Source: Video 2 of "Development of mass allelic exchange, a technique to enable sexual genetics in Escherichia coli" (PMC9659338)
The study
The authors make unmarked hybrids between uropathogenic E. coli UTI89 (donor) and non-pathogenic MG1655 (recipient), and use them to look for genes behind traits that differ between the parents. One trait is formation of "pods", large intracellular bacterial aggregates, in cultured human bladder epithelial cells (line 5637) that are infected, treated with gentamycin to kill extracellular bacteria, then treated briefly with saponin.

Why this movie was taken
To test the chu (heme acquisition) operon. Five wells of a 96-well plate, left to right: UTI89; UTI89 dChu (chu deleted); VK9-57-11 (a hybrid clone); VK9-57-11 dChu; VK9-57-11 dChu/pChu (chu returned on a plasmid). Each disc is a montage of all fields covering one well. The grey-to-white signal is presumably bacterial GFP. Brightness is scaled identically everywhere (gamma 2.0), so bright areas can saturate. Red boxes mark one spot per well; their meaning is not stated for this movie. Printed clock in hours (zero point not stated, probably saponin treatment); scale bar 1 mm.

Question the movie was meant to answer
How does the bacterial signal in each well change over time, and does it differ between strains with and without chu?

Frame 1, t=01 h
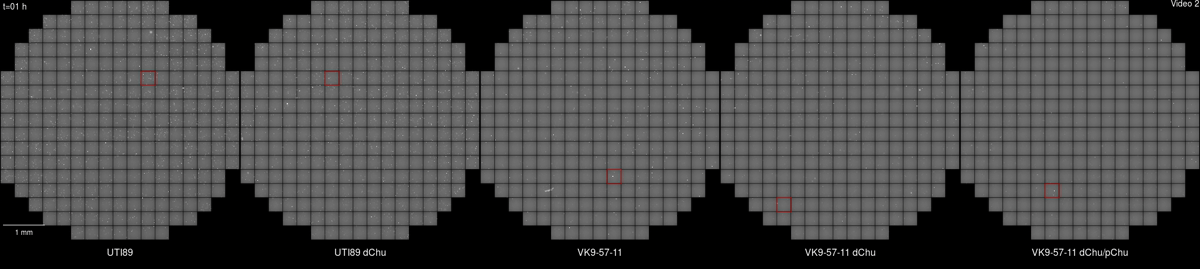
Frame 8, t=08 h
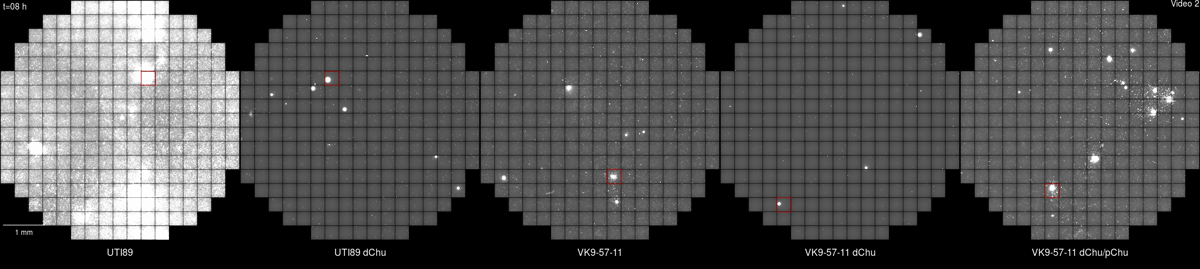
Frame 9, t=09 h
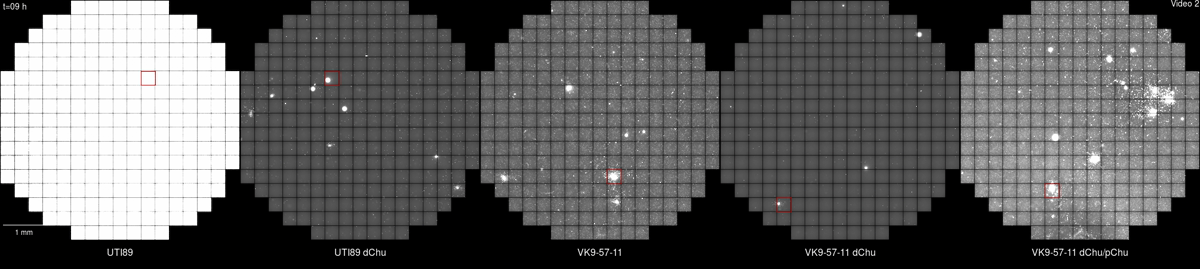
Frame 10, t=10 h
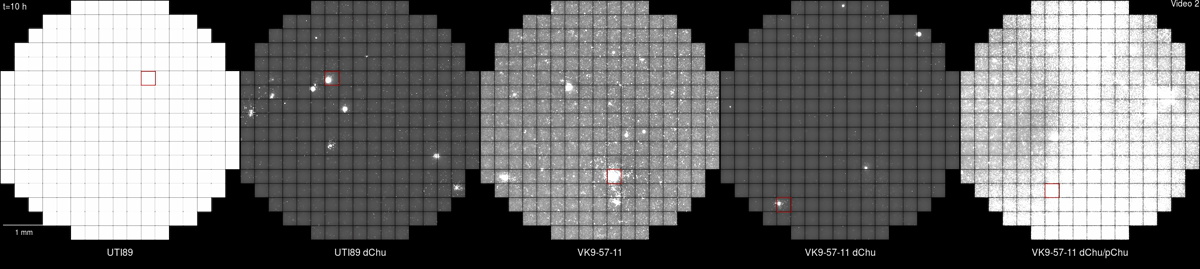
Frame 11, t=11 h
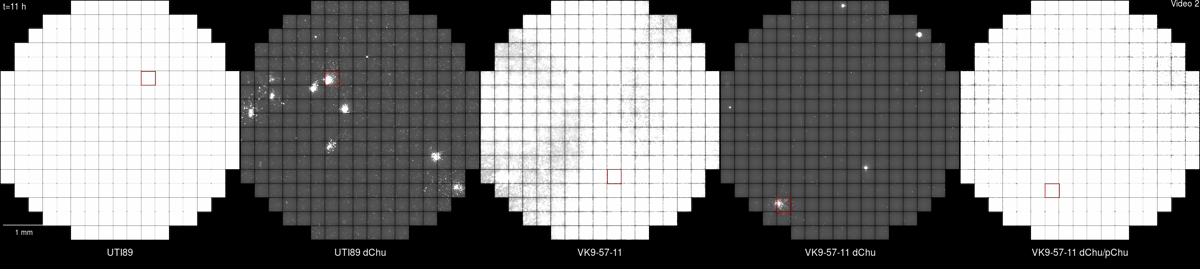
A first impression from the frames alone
Chu loss may lengthen the phase before release much more than the phase after it. From the frames and earlier notes: UTI89 foci turn ragged from 5 h and a diffuse rise starts at 6-7 h. UTI89 dChu foci turn ragged at 10-11 h and a weak diffuse signal follows by 12 h. The interval from ragged foci to first diffuse rise is about 1-2 h in both, although release is about 5 h late. Inference: chu may matter mainly for growth inside the pod, where heme may be the usable iron, and less once bacteria reach the medium. The hourly sampling makes this a coarse estimate.

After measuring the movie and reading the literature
Chu loss delays pod release; later effect unclear
In one well each, all eight clusters of uropathogenic E. coli lacking the heme-uptake operon burst out of bladder cells about five hours later than the six parent clusters; growth looked slower both before and after release, more so before, and why is untested.

The decisive tests are missing: the movie has one well per strain, no complemented UTI89 dChu, no growth in medium alone, and ends one to two hours after the mutant is released.

UTI89 carrying chu fills bladder cells and scatters early. Here 6 of 6 measured foci spilled at 5-7 h, whereas 8 of 8 foci of UTI89 dChu spilled at 10-11 h (images). The delay is real within these two wells. UTI89's timing repeats in Movie S1, which has no UTI89 dChu.

The first reader's finer claim is that the step from ragged foci to diffuse signal lasts 1-2 h in both strains, so that chu matters mainly inside the pod. From first release to a fixed faint level took 0.9 h in UTI89 and 1.6 h in dChu, which hourly frames cannot separate. But one hour after the commonest release time, diffuse signal was 4.6-fold lower in dChu. Similar lags therefore do not show similar growth.

Refitting every focus gave a fairer comparison. Before release the median was 0.65 doublings per hour in dChu (8 foci) and 1.55 in UTI89 (6 foci). In the first hour after release, local signal rose at 1.73 and 2.48, with one UTI89 outlier. So the mutant is slower in both stages, about 2.4-fold before and 1.4-fold after. That inequality fits the reader's direction but not a post-release phase that is unaffected. Rates after release also include dispersal, which can hide a growth difference.

Other results cut against a simple role for chu. The chu-positive hybrid grew before release no clearly faster than UTI89 dChu (0.79, p=0.16), so strain background matters. The brightest dChu focus matched or exceeded five of six UTI89 foci at 4 h yet stayed round until about 10 h, so release timing may be affected separately. The post-release rate of dChu lies within that of the chu-positive hybrids.

The paper already reports delayed pod kinetics in UTI89 dChu, citing this movie, and Fig. S6E shows scattering at 5 h versus 10-11 h. I found no split into stages. Published work shows chuA induced in intracellular communities and ChuA raised inside bladder cells, though heme transport is also enriched in urine and chuA was not raised in ordinary bladder cells at 24 h.

Verdict: delay confirmed and known; a larger deficit before release is plausible but about even odds; heme as the cause is untested. Growth in cell-conditioned medium, with and without hemin, would decide it.

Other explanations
1) General slow growth in both stages, partly masked after release because dispersal adds signal (0.35). For: ring and diffuse rises both slower in dChu; 4.6-fold less diffuse signal; VK9 dChu spills from 1 of 2 foci at 11 h with no diffuse rise by 12 h. Against: dChu's post-release rates match those of the chu+ hybrid wells.
2) Release timing rather than growth (0.1 alone, probably contributing). For: the brightest dChu focus (core 5.1 at 4 h) matched or exceeded 5 of 6 UTI89 foci (2.1-5.1; the sixth 15.5), yet stayed round to about 10 h; lag from core signal 5 to release is 4.0 h in dChu and 1.7 h in UTI89 (p=0.04). Against: chu+ VK9-57-11 has a similar lag, 3.3 h (p=0.49); 7 of 8 dChu foci reached core signal 5 only after 6 h.
3) Well-to-well variability or starting load (0.1). For: the paper calls the assay highly variable; one well each. Against: all 8 dChu foci shift, and VK9 dChu spills later (11 h) than its parent (8-9 h) and complement (7-8 h).
4) Display artefact (below 0.05). Saturation, fade and 8-bit steps bias rates but cannot make a 5 h shift under uniform scaling.

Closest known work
Nearest: PMC9659338 (source, opened): same movie, same delay, described as delayed pod formation. Left as new: only a coarse split into rates before and after release, from one well each. Its reference 25, as described there: chu has a quantitative, non-essential role in mouse intracellular communities; not opened. PMC4959519 (opened): chuA up 13.6-fold, with chuS and chuT, in intracellular communities at 6 h, read as iron starvation; no release kinetics. PMC9149909 (opened): ChuA and ChuY raised inside J82 bladder cells, but heme transport also enriched in urine, which weakens a purely intracellular role. PMC4527590 (opened): chuA rises in bladder cells lacking Rab35 but was not raised in ordinary cells at 24 h, which also speaks against. PMC11495030 (opened): stage-resolved transposon screen of UTI89 including dispersal; the passages read name iroE for the intracellular stage, not chu.

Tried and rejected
Well medians were too coarse near threshold because of 8-bit steps; replaced by trimmed means. Fits on unsaturated frames failed for 4 of 6 UTI89 foci and threshold crossings dropped bright foci, so all foci were refitted; the pre-release ratio fell from about 3 to 2.4. The first ring method subtracted diffuse signal and was noisy (UTI89 1.9-3.7 with one at -2.86; dChu 1.5-3.4); the refit without that subtraction includes local diffuse signal. Ring-based release times in VK9 wells are contaminated by diffuse signal, so release-to-diffuse lag there was not interpreted. Saturated UTI89 frames (9-12 h) were not used. The claim that the post-release phase is unaffected was dropped.

